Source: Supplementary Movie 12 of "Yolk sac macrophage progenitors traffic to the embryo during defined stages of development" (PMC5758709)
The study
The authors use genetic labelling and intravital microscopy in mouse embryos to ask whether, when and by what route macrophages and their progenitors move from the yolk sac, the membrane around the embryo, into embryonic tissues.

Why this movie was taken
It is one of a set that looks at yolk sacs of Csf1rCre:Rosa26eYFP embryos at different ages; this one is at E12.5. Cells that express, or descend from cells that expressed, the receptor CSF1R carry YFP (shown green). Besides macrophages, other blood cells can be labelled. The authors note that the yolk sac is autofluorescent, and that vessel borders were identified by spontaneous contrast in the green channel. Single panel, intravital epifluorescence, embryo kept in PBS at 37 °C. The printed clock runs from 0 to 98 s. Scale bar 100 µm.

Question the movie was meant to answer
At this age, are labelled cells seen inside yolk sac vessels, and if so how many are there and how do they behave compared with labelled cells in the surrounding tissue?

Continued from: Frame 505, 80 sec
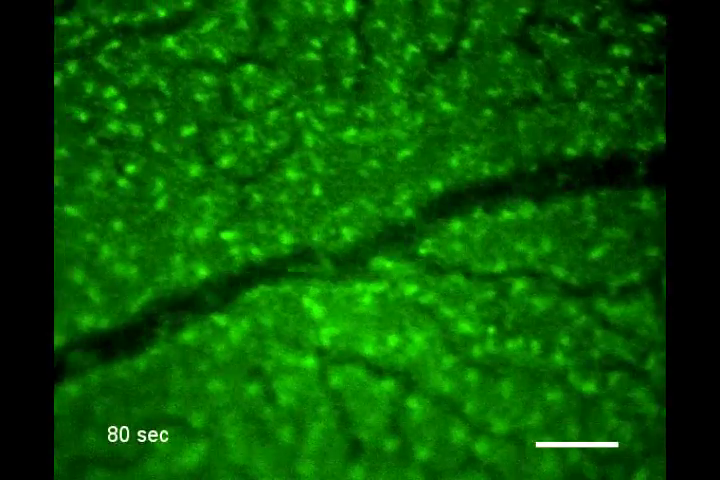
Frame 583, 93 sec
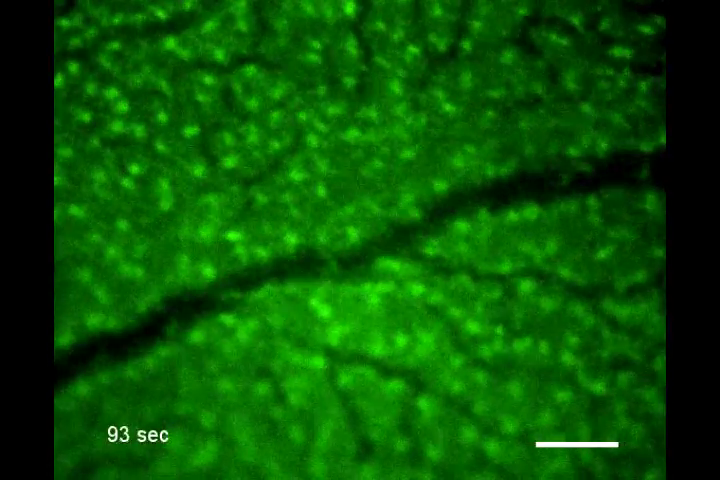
The two travelling Csf1r-lineage cells leave the large vessel by about 82 s, the second moving on past the left-hand strand, and further labelled cells follow them in the same direction. Distinct spots travel about 250 µm leftward between 84 and 85 s, about 70 µm in one 0.4 s step near 87 s, and about 350 µm in 1.6 s between 91 and 93 s. At roughly 0.2 mm/s a cell crosses this stretch of vessel in about 3–4 s and should be caught in several images. Labelled traffic is therefore intermittent but continuing, and its leftward direction is confirmed.

The left-hand strand persists at its site, as wall-attached or extraluminal material should. The tissue cells barely move until 90 s, then shift slightly by 93 s, ending about 1–5 µm farther along above the vessel and 8–12 µm below, with neighbours kept. As at 67 s, the lower side moves more, so the yolk sac is still deforming passively around a settled, probably macrophage-rich population.

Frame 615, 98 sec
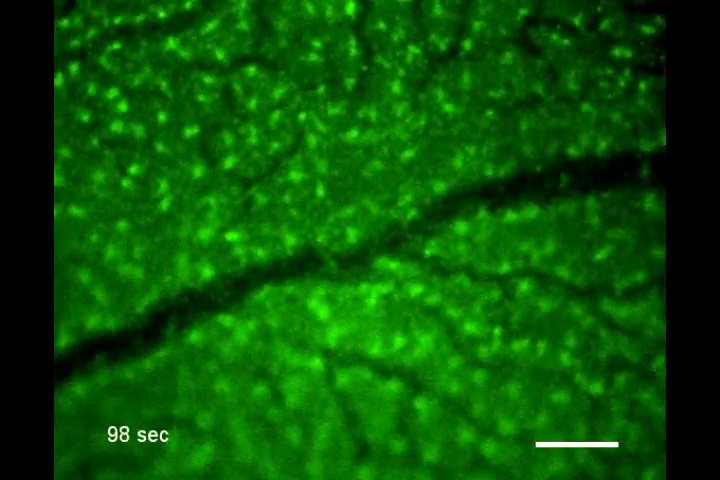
The Csf1r-lineage cells end the movie settled in the yolk sac tissue, while a last few labelled cells pass through the large vessel. Two small spots travelling close together in the right-hand part at 93 s move leftward, the leading one about 165 µm in the next 0.8 s, and a similar pair lies left of the left-hand strand at about 95 s. After that the lumen shows only faint specks. The membrane is almost motionless from 93 to 98 s. Cells on both sides keep their neighbours and lie within a few micrometres of their places, as expected of resident macrophages over so short a time.

With the wall this steady, the lumen's darkness still changes beside the left-hand strand, most clearly around 94 s, which fits red cells redistributing in the blood, though focus could contribute. The strand itself stays put, again favouring attached or extraluminal material. By 98 s a faint speck in the right part of the lumen and a diffuse pale patch farther left could be labelled cells in flow, but neither can be tracked.

Over the whole movie, each labelled cell in the lumen is fleeting but such cells keep coming, always leftward at about 0.2 mm/s, beside the dense, stationary tissue population.

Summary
The E12.5 yolk sac keeps a dense population of Csf1r-lineage cells, probably mostly resident macrophages, around a large vessel darkened by blood, and blood carries labelled cells through that vessel throughout the movie. Tissue cells kept their neighbours; over stretches of 11–20 s most stayed within 2 µm of where the local movement of the sheet would put them. The labelled cells in the lumen all travel one way, leftward from the far-right profile toward the left-hand strand, mostly at 150–240 µm/s. Single cells can be followed in successive images at, for example, 20–22, 45–49, 56–60, 78–81 and 91–93 s. In the small branches, two labelled cells moved far more slowly, at about 43–52 and 61–63 s.

The membrane moved in bursts at about 13–14, 33–35, 53–55 and 77–80 s, sliding 20–30 µm above the vessel and less below, often springing back before settling forward. Between bursts the upper tissue stayed put while the lower tissue crept on. Shared drift came to about 90–100 µm.

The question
Yes, labelled cells are present inside yolk sac vessels at this age. About 70% of distinct images show at least one bright spot in the large vessel, usually one or two. Because each cell is seen several times, this amounts to perhaps 20–45 bright passages past any one point in 98 s, about one every few seconds, with more dim ones uncounted and fewer passing after 60 s. Hundreds of labelled tissue cells stay still meanwhile. Identity is open. The study's movie of Cx3cr1-GFP cells at this age shows almost no comparable moving spots, so many of these cells are probably not CX3CR1-positive premacrophages, although brightness differs between movies. In an inducible Csf1r lineage tracing, labelled red-cell precursors increase in the blood from E12.5 to E14.5 (PMC7879581), and these are good candidates. Some dim spots may be autofluorescent blood elements. The direction relative to the embryo, the destination and change with age are not shown.

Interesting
First, profiles persist at wall-linked sites, including the left-hand strand. They could be perivascular macrophages, cells adhering to the endothelium, or tissue strands. I am confident that the strand is fixed, but not of its identity; its looped appearances at 47 and 79 s were cells passing it. Confocal stacks with an endothelial label and a plasma dye would place it.

Second, the sheet behaves as if it sticks, creeps and slips, about every 20–24 s. Embryo movement, maternal breathing if attached, or yolk sac contraction could drive this. The deformation is clear, its cause a guess. Recording heartbeat and body movement alongside, then pausing each, would test it.

Third, one labelled cell crept along a curved path among the small branches at a few micrometres per second, and another slowed there and may have lodged for several seconds. Capillary transit, and perhaps brief adhesion, would explain this, and such slowing could give a circulating cell time to leave the blood. No exit was seen, and the lower tissue gradually lost focus, which also limits any reading of darker branches. Labelled plasma imaged fast at fixed depth would test it.

